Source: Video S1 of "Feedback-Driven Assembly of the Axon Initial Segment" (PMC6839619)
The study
The authors ask how the axon initial segment, the specialised region at the base of the axon, is put together. They use cultured rat hippocampal neurons, non-neuronal cell lines and purified proteins to examine how the scaffold protein Ankyrin-G, membrane proteins and microtubules relate to one another.

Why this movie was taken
It is part of the basic description of the long, 480 kDa form of Ankyrin-G (480AnkG) in a non-neuronal cell, expressed without an added membrane partner. It shows a live COS-7 cell (monkey kidney fibroblast line) co-expressing 480AnkG-GFP (shown in magenta) and EB3-RFP (shown in green), a protein that marks the growing plus-ends of microtubules; where the two colours overlap they appear white. It is a single merged panel, with both channels recorded simultaneously, 121 time points 1 s apart (100 ms exposure), clock 00:00 to 02:00 min. Each time point may be repeated in the file. No drug is mentioned. Scale bar 5 µm.

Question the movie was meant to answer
Where is 480AnkG in the cell relative to EB3, and how do the two signals behave over time?

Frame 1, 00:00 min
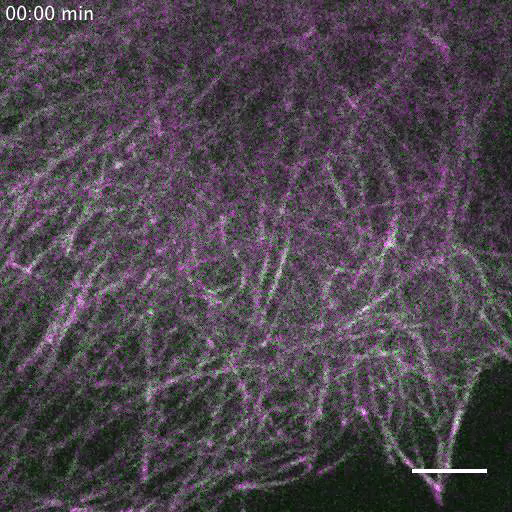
Ankyrin-G is the scaffold that normally holds sodium channels and adhesion molecules in the membrane at the base of the axon. Its giant 480 kDa form has a very long tail which, in other work, binds EB proteins through SxIP-type motifs and so can couple membrane to microtubules. A COS-7 fibroblast lacks an axon initial segment, and no membrane partner has been added, so the experiment asks where the scaffold goes when it can choose among the cell's own structures. EB3 normally concentrates as short comets on growing microtubule plus-ends, where it recognises the freshly added tubulin, and binds the older lattice only weakly.

At this moment 480AnkG lies along long, gently curved filaments that have the layout of a microtubule array: they cross in the cell interior, run along the edge and converge in a pointed corner. EB3 lies on many of the same filaments, often over several micrometres, rather than only in isolated comets. Probably the overexpressed scaffold holds EB3 on the lattice, although high EB3 expression alone could also do this. Both proteins also give a diffuse haze, likely an unbound pool, and 480AnkG does not outline the cell border evenly, as a mainly membrane-bound protein might. One frame cannot show growth or exchange.

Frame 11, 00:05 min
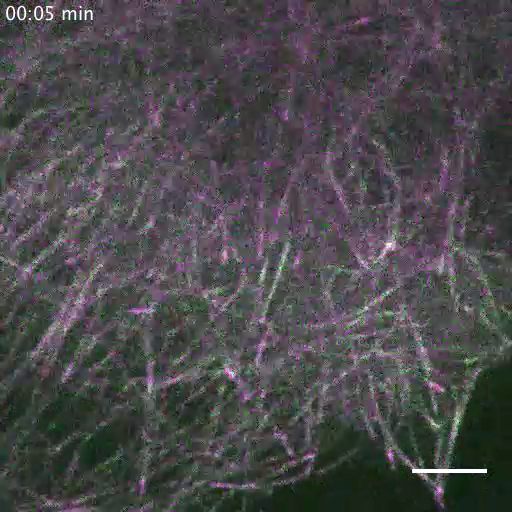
480AnkG stays bound along the microtubule-like array over these five seconds while its density on single filaments shifts from second to second. The parallel pair in the cell interior, the strands along the edge and those meeting in the pointed corner all keep their course, and EB3 still covers long stretches of them. This supports lattice binding over a picture of isolated comets.

On this stable background, short 480AnkG-rich segments appear, often with EB3. One lies at the lower end of the longer strand of the pair, and that strand's visible end advances by roughly a micrometre toward the cell edge, a pace compatible with microtubule growth. Others appear on a filament leading toward the corner. Probably the scaffold's tail and EB3 load together onto new lattice, but binding to an existing microtubule, or a filament bending into focus, could look similar. One short segment appears by 00:02 and then stays put, so not every enrichment follows a growing tip.

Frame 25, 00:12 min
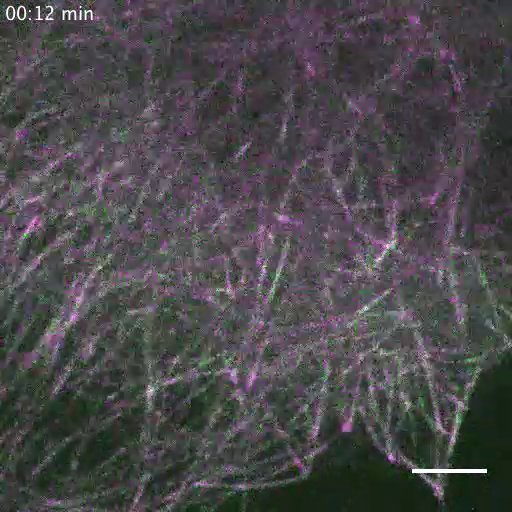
Microtubules probably keep growing toward the cell margin, with 480AnkG loading onto their advancing ends while it and EB3 stay on the lattice behind. The 480AnkG-rich lower end of the longer strand in the pair continues along the same course, gaining roughly 1.5 µm in seven seconds. That matches its earlier pace, which favours plus-end growth over a brief bend into focus. The EB3-rich stretch farther back stays in place, as expected if EB3 is also held on older lattice rather than travelling only with the tip.

A second, faster end carries 480AnkG out toward the concave margin. From 00:09 its dense spot moves about 1.3 µm in three seconds, roughly 0.4 µm/s, reaching the thin rim of the cell by 00:12. EB3 advances with it and both proteins coat the strand behind, so a growing microtubule fits better than a fixed membrane cluster. Elsewhere, the strong 480AnkG patch on the filament leading to the pointed corner fades while the filament itself remains visible, probably because a tip moved on or scaffold unbound.

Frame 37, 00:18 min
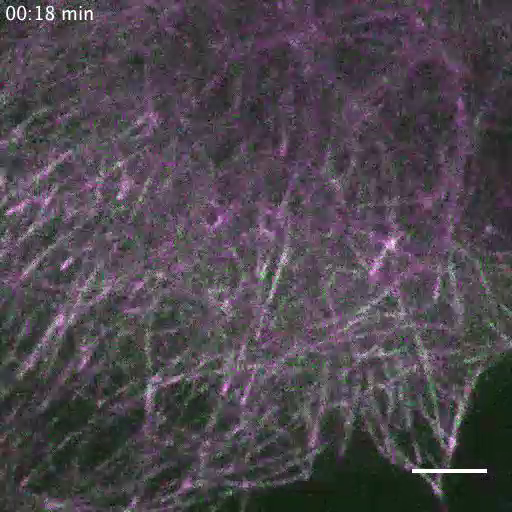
Microtubules probably continue to elongate toward the margin, carrying 480AnkG-rich ends, while both proteins stay on the lattice behind. The lower end of the longer strand in the interior pair advances roughly another 1-1.5 µm in six seconds, close to its earlier pace. Beside it, a neighbouring filament also ends in a 480AnkG-rich segment, lying about 1 µm nearer the edge than a similar segment did at 00:12, although its identity is less certain.

The fast end at the concave margin does not stop where it first met the rim. Its 480AnkG spot travels on for about 1-1.5 µm across the thin edge until 00:16, slows, and thins out, leaving a strand that carries both proteins. As the advance slows, the scaffold's excess over EB3 disappears. That is what a tip-enriched protein would do when a microtubule stops growing, and no dense 480AnkG remains as a membrane patch.

By contrast, the kinked filament farther inside keeps a bright patch rich in both proteins at its bend throughout. This probably marks a crossing or curved lattice rather than a travelling tip.

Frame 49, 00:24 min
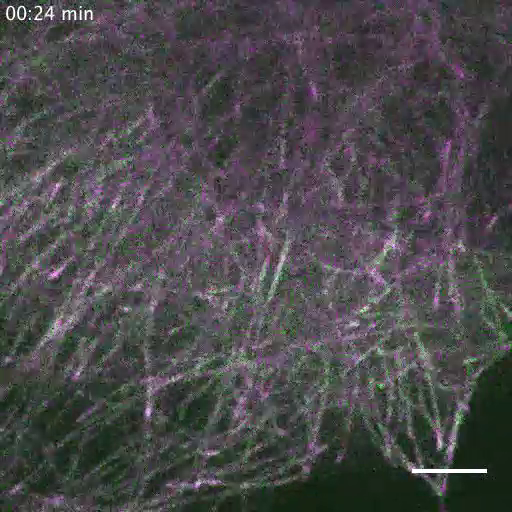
Two behaviours of 480AnkG now separate: a small part moves outward in discrete segments, while most remains bound along a persistent microtubule-like array. The clearest mover is an isolated, 480AnkG-rich segment within the slanted filaments of the inner cell. It stays almost still until 00:20, then advances about 1 µm along its own axis toward the periphery by 00:24, with weaker signal behind it. A microtubule tip that pauses and then resumes growth would produce this, although transport of a short filament is also possible.

The longer strand of the interior pair stops extending. Its recently added lower stretch remains until about 00:20, then loses 480AnkG and EB3 together and is hard to trace by 00:24. Loss of both markers points to shortening of the microtubule or to its leaving focus, rather than to release of the scaffold alone. The older part of the strand keeps both proteins at steady levels, so 480AnkG, like EB3, can persist on long-lived lattice.

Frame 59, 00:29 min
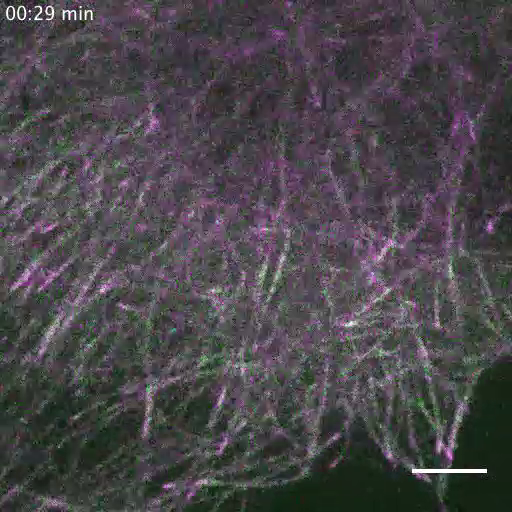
Several microtubules probably continue growing outward while older, scaffold-coated ones hold their place. The clearest case is a filament near the cell margin, where 480AnkG changes from a compact spot into a longer stretch whose leading end lies roughly 1.5 µm farther toward the edge. EB3 covers its inner part, as expected if both proteins remain on the lattice behind a growing tip. Among the slanted inner filaments, the earlier moving 480AnkG segment lengthens outward by about 1 µm, and a second becomes prominent beside it by 00:27. That one could also be a filament entering focus.

By contrast, the compact spot rich in both proteins near the filament crossings stays fixed from 00:25. By 00:27 a more continuous coated filament links it to the lattice above, through growth, added binding or straightening. The interior pair retains its EB3 without clear further extension, so EB3 here still marks stable lattice, and bright 480AnkG enrichment alone does not identify a growing end.

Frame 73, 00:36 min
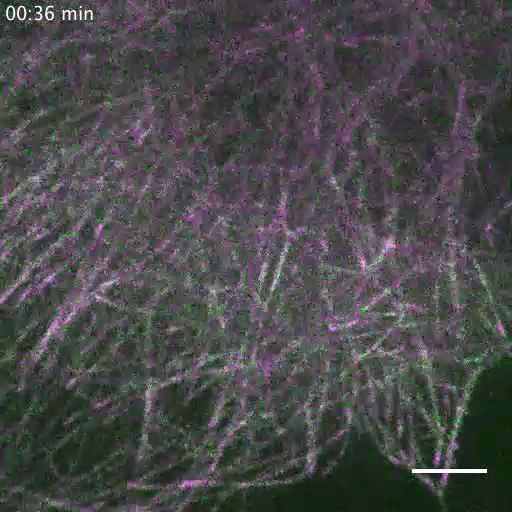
Microtubules are probably still growing outward. The two 480AnkG-rich segments among the slanted inner filaments shift in parallel toward the periphery, each by roughly 1 µm in seven seconds, while coated lattice remains behind the first. Their similar pace and shared direction favour plus-end growth over filaments merely entering focus, although sliding of the array could also contribute.

Near the margin the ends slow but do not all stop. The straight filament with a 480AnkG-rich lower end creeps on while its enrichment spreads thinly along it. Where another filament meets the concave edge, a dense 480AnkG spot forms by about 00:31 and moves about 0.8 µm farther out by 00:36, only about 0.15 µm/s. It therefore behaves as a slowly growing tip rather than a patch held at the cortex. A third end follows the concave margin itself, gaining about 1.5 µm with EB3 along the stretch behind it.

The compact spot at the interior crossings has also begun to move along its slanted filament since about 00:32. The interior pair keeps both proteins and its position throughout, so older lattice remains stable.

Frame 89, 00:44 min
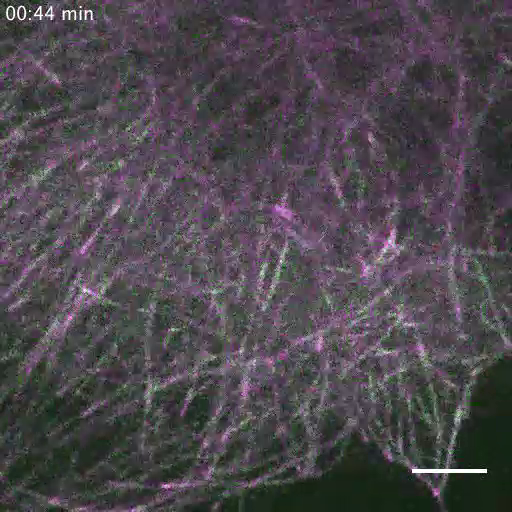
One microtubule end now grows steadily across the interior with 480AnkG concentrated at its front. The compact spot that rested near the crossings until about 00:32 continues to advance along its slanted course, gaining almost 3 µm between 00:36 and 00:44, or roughly 0.35 µm/s. EB3 advances with it and both proteins cover the new stretch behind. A smooth front that leaves coated lattice fits plus-end growth after a pause better than scaffold spreading along an old filament.

From the same place, a smaller 480AnkG segment shifts slowly toward the cell edge by 00:44, suggesting a second filament had overlapped it. Another segment, below the interior pair, emerges by 00:40 and then barely moves, so it could be a stalled tip or local loading. At the concave edge the dense spot creeps outward until about 00:40 and then thins, leaving a coated strand.

Not every microtubule persists. The straight filament that had grown toward the margin loses 480AnkG and EB3 together from about 00:40, and its outer part is gone by 00:44, most simply because it shortened.

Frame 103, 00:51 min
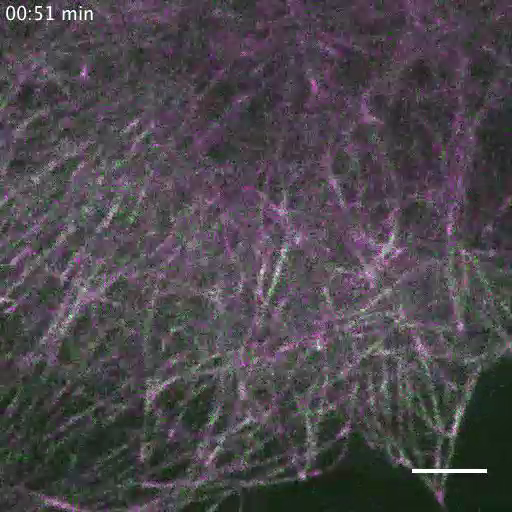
Growing ends, rather than exchange on fixed tracks, explain most of the 480AnkG redistribution here. The dense patch just above the interior pair is one such end. From 00:44 it moves away along a slanted course and lengthens, gaining about 2.5 µm by 00:50, while both proteins remain on the strand it leaves behind. It runs obliquely toward the slanted inner filaments, so ends in this cell do not all head for the nearest edge. A separate small spot, rich in both proteins, reaches the upper end of the pair from the opposite side at about 00:48 and stays there, perhaps a tip paused at a crossing.

The end that left the interior crossings also keeps going, by about 1 µm. The 480AnkG-rich stretch that forms below the pair along the transverse course by 00:50-00:51 is the front of this same filament, with EB3 behind it, so new lattice is being coated here rather than an old track being reloaded.

Among the slanted inner filaments, the dense segments thin while coated strands remain. The pair keeps its position and both of its proteins.

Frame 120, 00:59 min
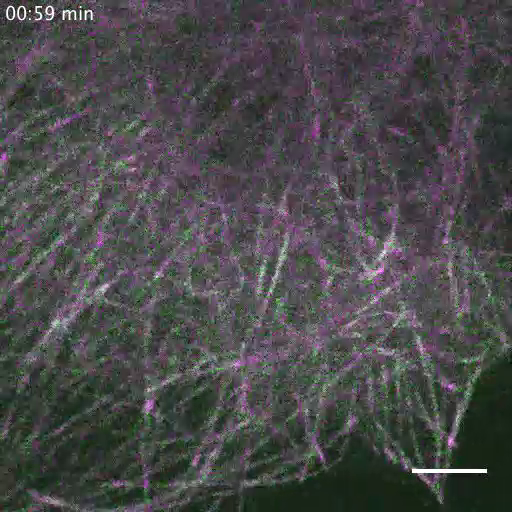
Some microtubules probably continue to elongate at 480AnkG-rich ends, while the coated array behind them stays in place. On the steep filament that runs toward the lower margin from a bend, the outer 480AnkG enrichment advances about 2 µm in eight seconds, reaching the edge region by 00:58. The strand remains visible behind it, as a growing tip would leave it. The longest-running end, on the transverse course below the interior pair, gains almost 3 µm and by 00:58 meets the filaments that cross it. The scaffold spread over several micrometres there is the coated lattice behind this front, and EB3 shares it.

Among the slanted inner filaments, a segment shared by both proteins becomes shorter and richer in 480AnkG as its outer end gains roughly 1 µm, then it halts by 00:58. Scaffold may therefore concentrate at a slowing tip, though uneven binding could do the same. Along the strand to the pointed corner, a compact 480AnkG spot is not simply formed in place: it creeps about 1 µm toward the corner until 00:58, which suggests a slow tip. The interior pair stays fixed with both proteins on it.

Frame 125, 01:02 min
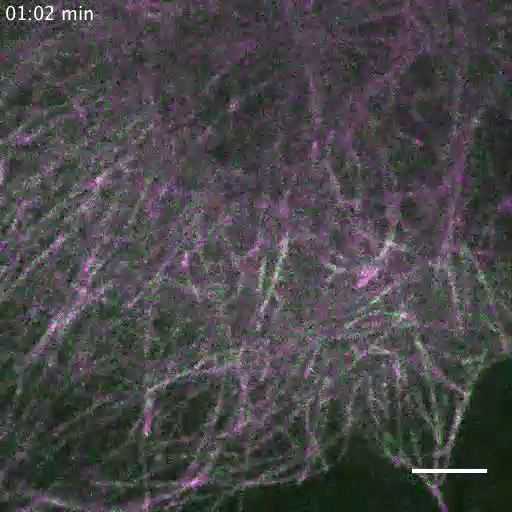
One probable growing end stands out, and one long filament is suddenly lost. On the steep filament below the bend, the compact 480AnkG spot becomes a longer stretch whose leading end gains roughly 1.5 µm toward the margin in three seconds. The advance continues over the whole interval while the rear stays coated, as growth with scaffold left behind would produce. At the foot of the curved filament, another dense 480AnkG segment extends by more than 1 µm with EB3 beside it.

The transverse stretch laid down over the previous half minute vanishes between 00:59 and about 01:01. 480AnkG and EB3 disappear from it together over several micrometres, and no filament can be followed there afterwards. This is not selective unbinding of the scaffold. The microtubule may have broken down or left the focal plane, and the speed of the loss makes simple shortening from one end less likely.

The longer strand of the interior pair now shows a lower end about 1 µm farther out, with both proteins on the extension, so it may be growing again, but refocusing remains possible. The spot on the corner strand fades, while 480AnkG is now denser at the corner's tip, probably through separate arrival.

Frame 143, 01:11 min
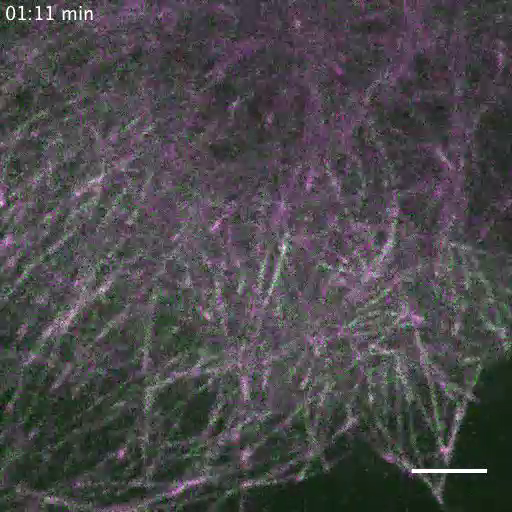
Growing ends slow, stop or lose their scaffold in this interval. A slanted filament above the curved one grows about 2.5 µm in five seconds from 01:02, carrying both proteins, until it meets the vertical bundle at about 01:07. There it stays without further advance, its 480AnkG enrichment lasting a few seconds more. The contact may halt growth, but one case cannot show that.

The dense patch at the foot of the curved filament spreads thinly within about a second and does not reform, while both proteins still mark the rest of the filament, so a short new end may have shrunk, left focus or lost scaffold. On the steep filament below the bend, the scaffold is still dense at 01:03 but then thins to a faint strand reaching toward the margin. This suggests that enrichment there outlasts rapid advance by only seconds.

The longer strand of the pair does not keep its new lower extension, so the regrowth I suggested at 01:02 was reversed or was only brief labelling. Its older part stays put, and both proteins concentrate at its upper end from about 01:06, probably at a crossing. 480AnkG also thins at the corner's tip, without lasting capture.

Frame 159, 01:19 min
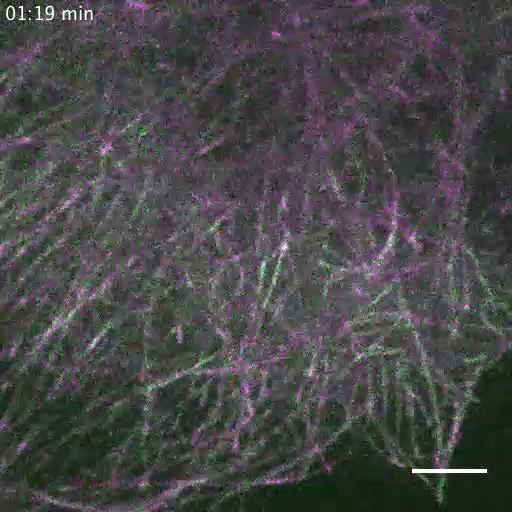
480AnkG keeps appearing at short advancing ends while the long-lived array holds its place. Near the bend of the filament that leads to the pointed corner, the dense patch shifts about 1 µm toward the side margin between 01:11 and 01:16 and then thins, as a slow tip would. Beside the curved filament, a thin strand crosses it by 01:15. From 01:16 a short 480AnkG enrichment lies just beyond the crossing, extends by about half a micrometre until 01:18 and then fades, leaving EB3 at the same place. Growth across the filament followed by a pause would fit.

Below the interior pair, where the transverse stretch was lost around 01:01, a faint strand carrying both proteins spans the crossings for about a second near 01:19. It is too weak and brief to tell whether an old track has been reloaded, a filament has come back into focus or a new one has grown there.

In the pointed corner, the compact scaffold spot lasts a few seconds and then thins, while EB3 remains visible toward the tip. The interior pair stays fixed with both proteins on it, so scaffold on older lattice is steadier than scaffold at the ends.

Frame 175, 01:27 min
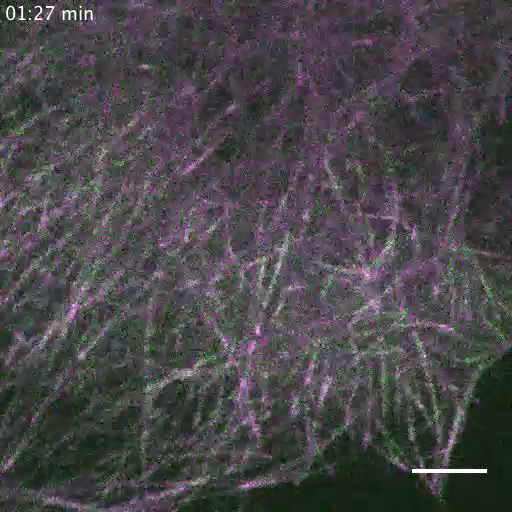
Microtubule ends probably keep growing while the older lattice stays coated. From the crossing at the foot of the curved filament, a short 480AnkG-rich segment advances about 1 µm until 01:23. It then stays where it meets another slanted filament until about 01:25 and spreads out by 01:27, as if a tip had met an obstacle and paused. Contact with the other microtubule as the cause is only a guess.

A second end crosses the interior pair itself. Starting beside the upper end of the longer strand at about 01:20, it passes over the top of the shorter one and extends about 2 µm in eight seconds, leaving a strand with both proteins behind it. Here two crossings do not stop it. Near the bend of the filament that leads to the pointed corner, a 480AnkG streak appears by 01:23 on a course toward the side margin and gains a little under 1 µm by 01:27, also consistent with growth.

Scaffold builds up on the strand descending from below the interior pair, where compact spots by 01:24-01:25 may be tips or separate loading. The longer strand of the pair loses its dense scaffold at the upper end but stays coated by both proteins.

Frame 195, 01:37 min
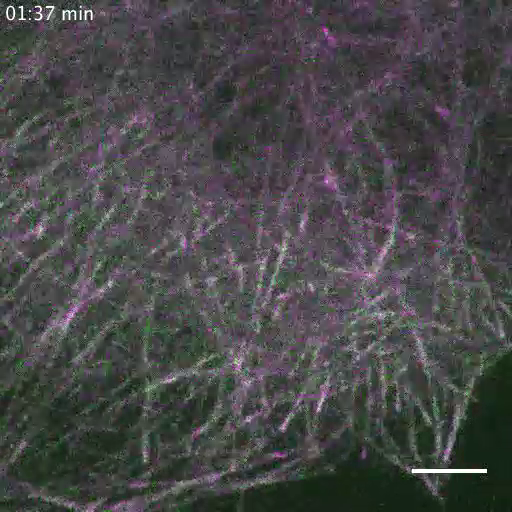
Microtubule growth probably continues toward the lower margin, with 480AnkG on the advancing end and older tracks kept in place. Between the interior pair and that margin, a 480AnkG-rich end moves outward by about 1 µm from 01:32 to 01:37, close to 0.2 µm/s, and EB3 moves with it. The long slanted streak seen by 01:35 forms because a second enrichment behind it joins the coated stretch, so the end itself does not leap ahead. The segment beside it gains less than 1 µm over the interval, so neighbouring filaments are not sliding outward together.

Elsewhere 480AnkG stays at fixed sites. It becomes dense at the crossing at the foot of the curved filament by 01:32, stays until 01:35, then weakens while EB3-bearing lattice persists. The streak heading for the side margin fades without clear further advance. The end that crossed the interior pair has slowed, and its coated strand remains. A compact spot reaches or forms at the concave edge by 01:35, too recently to judge its stability.

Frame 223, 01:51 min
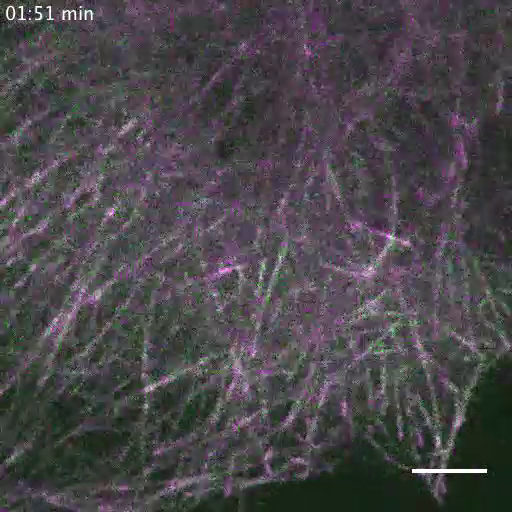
Microtubule ends probably keep growing through the crowded array. The best candidate crosses the curved filament: a compact 480AnkG spot sits on it at 01:44, and by 01:46 the scaffold reaches roughly 1 µm beyond. By 01:51 it coats about 4 µm across both sides. Growth past an existing microtubule fits, but a 480AnkG-rich strand crossed here at 01:15, so this could be reloading of the same track.

The dense segment beside the interior pair is also moving, though slowly. It is the end of the strand that passed over the pair earlier, and it extends away from the pair by about 1 µm between 01:38 and 01:50, near 0.1 µm/s, while the scaffold on it becomes denser. 480AnkG can therefore be strongly enriched at a slow or pausing end as well as at a fast one.

Below the foot of the curved filament, 480AnkG gathers at a crossing by 01:41 and extends along a short descending strand by 01:44, then largely leaves both by 01:51. The pair's lattice remains stable with both proteins. The compact spot at the concave edge is gone, another contact without lasting capture.

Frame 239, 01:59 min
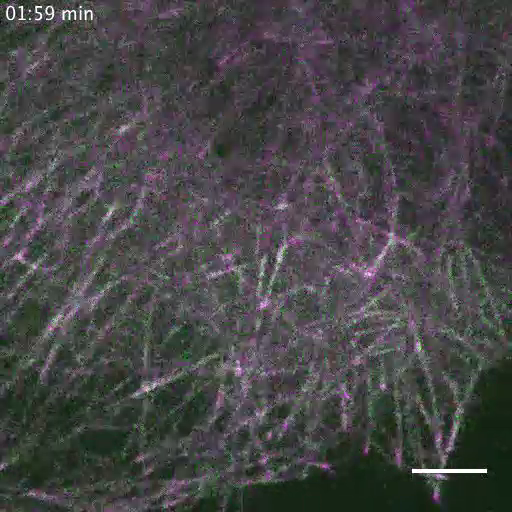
Microtubule ends keep growing to the last frames, and several now bring 480AnkG to the cell margin. From about 01:52, compact spots on separate filaments travel outward near the concave edge and the pointed corner, one of them by more than 1 µm, and by 01:59 they mark filament ends at the rim and in the corner's tip. Their approach shows that the scaffold arrives on microtubules rather than appearing there from the membrane, though how long it stays is not yet clear.

A long slanted filament coated by both proteins rests with its end where it meets a vertical filament until about 01:54, then extends a little under 1 µm beyond it by 01:57. A tip that paused at a crossing and then grew past would look like this, although loading onto existing lattice would too. The end beside the interior pair also speeds up, gaining about 1 µm from 01:51 to 01:55 before its scaffold thins.

Inside the cell, scaffold gathers below the interior pair from about 01:55 and again at the foot of the curved filament. The pair keeps both proteins. Overall, 480AnkG mainly follows microtubules, with little sign of stable membrane retention.

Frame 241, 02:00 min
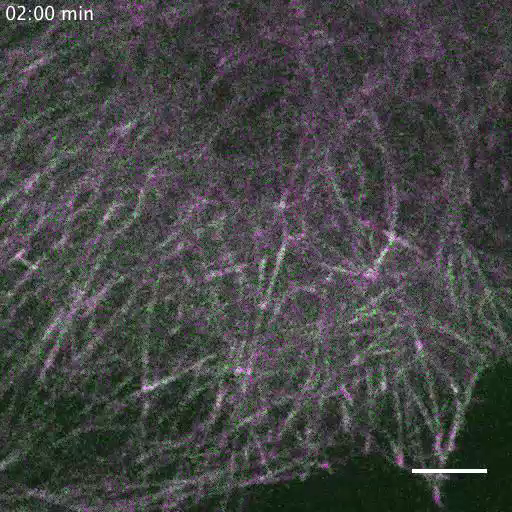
Over this last second the microtubule-like array keeps its layout, and 480AnkG and EB3 still share much of it. The interior pair, the curved filament and the strands into the pointed corner are all in place. The final frame is recorded with finer detail, so small differences in brightness or continuity are not safe evidence of binding or loss.

One difference bears on the previous note: dense signal on the long slanted filament now ends at its crossing with the vertical one, with only faint signal beyond. The growth past that crossing I suggested is therefore less secure, and brief loading or a rapid retreat of the tip fits as well. At the margin, one 480AnkG spot is weaker, while others and the one at the corner's tip remain, too briefly to show capture.

Across the two minutes, 480AnkG without an added membrane partner associates with microtubules in two ways, probably through EB proteins. It coats long-lived lattice steadily together with EB3, and it is further enriched at advancing ends, where its excess over EB3 fades within seconds of the end slowing or passing. Where whole stretches disappear, both proteins go together. This movie alone cannot show which protein recruits the other.

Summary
480AnkG is a giant scaffold whose tail, in other work, binds EB proteins (PMC12190637). In this COS-7 cell, with no added membrane partner, it lies mainly along a microtubule-like array that it shares with EB3, and part of both proteins remains diffuse. The array keeps its general layout from 00:00 to 02:00. The interior pair, the curved filament and the strands into the pointed corner stay recognisable, and both proteins stay on the pair throughout in nearly constant proportion.

On this background, 480AnkG is enriched at ends that advance continuously, very probably growing microtubule plus-ends. Examples are the edge strand (00:09-00:16, about 0.4 µm/s), the steep filament (00:20-00:33, about 0.2 µm/s), the end that crosses the interior on the transverse course (00:32-00:58, nearly 7 µm) and the end that passes over the interior pair (from 01:20). EB3 advances with them, and both proteins coat the lattice left behind. Most of these speeds lie near those reported for EB3 comets in another cell line, means of roughly 0.2-0.3 µm/s (PMC8606533). Ends also pause, and some stretches vanish. The steep filament's outer part (00:40-00:46) and the transverse stretch (00:59-01:01) lose 480AnkG and EB3 together, as when a microtubule shortens or leaves focus.

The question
The movie answers where 480AnkG is clearly, and how it behaves largely. 480AnkG shares filaments with EB3, often over several micrometres, and does not evenly outline the cell border (00:00, 00:24, 00:59, 01:27, 02:00). Both proteins therefore decorate microtubule-like lattice, and EB3 is not confined to comets. Over time the two behave alike: steady on old lattice, moving together at growing ends, and lost together where filaments disappear. 480AnkG differs mainly in being more concentrated at the ends.

Growth is not always separable from loading, sliding or refocusing, especially where filaments are crowded. Shared image compression also makes the two signals look more alike in fine detail than they may be. Without a tubulin marker, an EB3-only cell or EB depletion, the movie cannot show that EB3 recruits 480AnkG, or the reverse. Without a membrane marker, a weak membrane pool cannot be excluded.

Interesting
1. The ratio of 480AnkG to EB3 is highest at moving ends (in display units about 1.2-2, against about 0.8-1.2 on long-lived lattice) and falls within seconds as the end slows or passes, for example at 00:12-00:20 and 00:26-00:36. The scaffold may prefer freshly added tubulin, or EB1 concentrated there, while overexpressed EB3 also fills older lattice. I am moderately sure of the pattern, less of the values because of display scaling. Separate-channel recordings, EB1/EB3 depletion and EB-binding mutants of 480AnkG would test it.

2. Some ends rest at filament crossings before moving on (00:25-00:32, 01:23-01:27), and one stops at a bundle (01:07), yet another passes two filaments without stopping (01:20-01:28). Contacts may sometimes pause growth. My confidence is low. Labelled tubulin and comparison of pauses at and away from crossings would help.

3. 480AnkG reaches the cell edge on moving ends (00:09-00:16, 00:31-00:40, 01:52-01:59) and, where followed, thins within seconds without forming a lasting membrane patch. Microtubule arrival alone may not anchor the scaffold. I am moderately sure of the fading, less of its cause. Adding a membrane partner such as neurofascin or a sodium channel, and measuring dwell times and FRAP, would test it.

